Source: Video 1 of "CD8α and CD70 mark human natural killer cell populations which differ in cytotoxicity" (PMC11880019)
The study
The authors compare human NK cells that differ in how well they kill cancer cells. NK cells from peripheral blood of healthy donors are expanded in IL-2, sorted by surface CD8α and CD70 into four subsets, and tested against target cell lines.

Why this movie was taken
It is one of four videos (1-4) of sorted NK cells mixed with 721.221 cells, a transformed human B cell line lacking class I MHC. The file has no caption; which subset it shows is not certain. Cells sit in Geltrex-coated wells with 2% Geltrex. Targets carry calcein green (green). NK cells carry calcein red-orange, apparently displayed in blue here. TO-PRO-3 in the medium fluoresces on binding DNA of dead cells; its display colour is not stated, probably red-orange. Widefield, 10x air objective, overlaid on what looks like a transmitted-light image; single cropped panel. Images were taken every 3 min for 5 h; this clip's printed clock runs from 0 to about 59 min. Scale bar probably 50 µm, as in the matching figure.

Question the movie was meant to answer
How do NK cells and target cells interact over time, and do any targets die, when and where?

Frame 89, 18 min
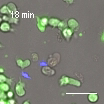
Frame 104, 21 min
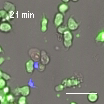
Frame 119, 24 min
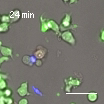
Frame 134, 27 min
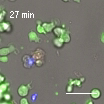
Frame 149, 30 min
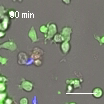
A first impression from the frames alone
One NK cell hauls several dead targets as a rosette instead of releasing them. Frames: between 18 and 21 min two calcein-poor victims swing about a quarter turn around the NK cell. At 41 min three bodies move with it in the same direction and order, by about 12-17 µm against about 18 µm for the NK cell. Bodies still touch it at 59 min. Established: serial killing is usually described as detach and move on, and dead cells do not crawl. Inference: this NK cell kills again while still attached to earlier victims, so attachment and lethal capacity are separable. The adhesion may be persistent LFA-1, released DNA or matrix. Strength: the 41 min co-movement is clear, but the cause is unknown and it is one cell in one field, although my notes record similar retention in two companion movies.

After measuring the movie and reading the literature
Killer cell keeps hold of some dead victims
In one movie, one human natural killer cell killed a third B cell while a dead body from its earlier kills was still beside it, and once moved together with a clump of dead bodies, but the shared movement was intermittent, one body was dropped, and killing without letting go and dragging of targets have both been reported before.

The evidence against comes first. Of six steps in which this natural killer (NK) cell moved more than 10 um, the tracked red corpse moved with it in three and not in three. The correlation of their steps at 24-42 min rests on two large steps; without them p=0.15, and later p=0.27. "Hauls instead of releasing" is therefore too strong.

What remains is one cell in one field. An NK cell is usually pictured as killing, letting go and moving on. Here it kills two B cells, keeps at least one of the bodies beside it, and kills a third at 21-24 min. At 18-21 min both bodies swing 83 and 96 degrees the same way around it. At clock 41 min the NK cell moves 18.9 um and the red body 18.4 um in nearly the same direction, while a round cell elsewhere moves 0 pixels. Two further bodies agree, but their tracking scores are weak, and template tracking fails for the other two. So the shared step is well measured for one body and visible by eye for the group.

From 45 min the pile mixes with live B cells. The red body lies 28-33 um from the NK cell at 51-57 min and then jumps 41 um while the NK cell moves 9 um. One small body is left behind from 48 min. It looks like a body already dead at 0 min and picked up at 18-21 min. If so, sticking does not require a kill by this NK cell; that identity is inferred.

Other movies support retention but not hauling. Several bodies stay around one killer in two of three (Videos 3 and 4). Video 4's shared motion is mostly field drift, and one corpse leaves; Video 3's killer separates and returns.

The best account is ordinary long attachment after killing, with occasional passive dragging. The source's Figure 5 plots contact times near 50 min and kill times near 10 min; the passages read do not discuss towing. Killing several 721.221 neighbours without detaching was reported in 2021 (PMC8008054), and dragging of targets by IL-2-activated NK cells in 2014 (PMC3945532). Possibly new is only the towing of several corpses, one perhaps not its own victim. A physical link is inferred. LFA-1, DNA, matrix stickiness and pulling by live B cells remain untested, and need blocking experiments and faster imaging.

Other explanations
These are not all mutually exclusive.
1. Non-specific stickiness of corpses (DNA, blebs, 2% Geltrex), not a retained synapse: 0.45, a possible mechanism of the best explanation. For: apparent pick-up of one body already dead at 0 min. Against: identity inferred; no test.
2. Live B cells push or pull the pile: 0.2 at 42 min, 0.5 after 45 min. For: the pile touches the B cell cluster; one neighbour moved 7 um the same way at 42 min; the red body moves 41 um while the NK cell moves 9 um at 57 min. Against: NK and red steps match closely at 42 min.
3. Stage drift or flow: under 0.05 for the 42 min step in the main movie (still cell and debris), but it explains most Video 4 co-motion.
4. Release and re-contact between frames: 0.25 for some bodies. For: Video 3 at 24-45 min. Against: two bodies rotate alike.
5. Swapped body identities: 0.25, mainly at 33-36 and 54-57 min. For: template tracking is poor in the pile.

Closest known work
Nearest, PMC8008054 (opened): with 721.221 targets NK cells "killed multiple available neighboring targets without prior detachment" in 3D Matrigel. Same: killing while attached. Differs: antibody-coated targets; no hauling in the passages read.
PMC3945532 (opened): IL-2-activated NK cells remain attached on average 110 min and occasionally "dragged target cells along" (data not shown). Differs: HEK293T targets, not stated to be dead or multiple.
PMC1828617 (opened): some NK cells stayed attached to 221 cells after lysis.
PMC6122987 (opened): 60% of NK cells detach from lysed targets without inhibitor.
PMC3631668: not available.
Left as possibly new: moving several corpses together, one perhaps not the NK cell's own victim; 1 cell.

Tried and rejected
Drift as the cause in the main movie at 42 min (rejected). Video 4 as independent evidence of hauling (rejected). Continuous coupling over 21-60 min (came out against: 3 of 6 large steps). Independent template tracking of all bodies at 39-42 min (inconclusive: two agree at weak scores, two fail). Template tracking of the small body in the pile (failed; colour used instead). Swapped bodies at 18-21 min (disfavoured, not excluded).

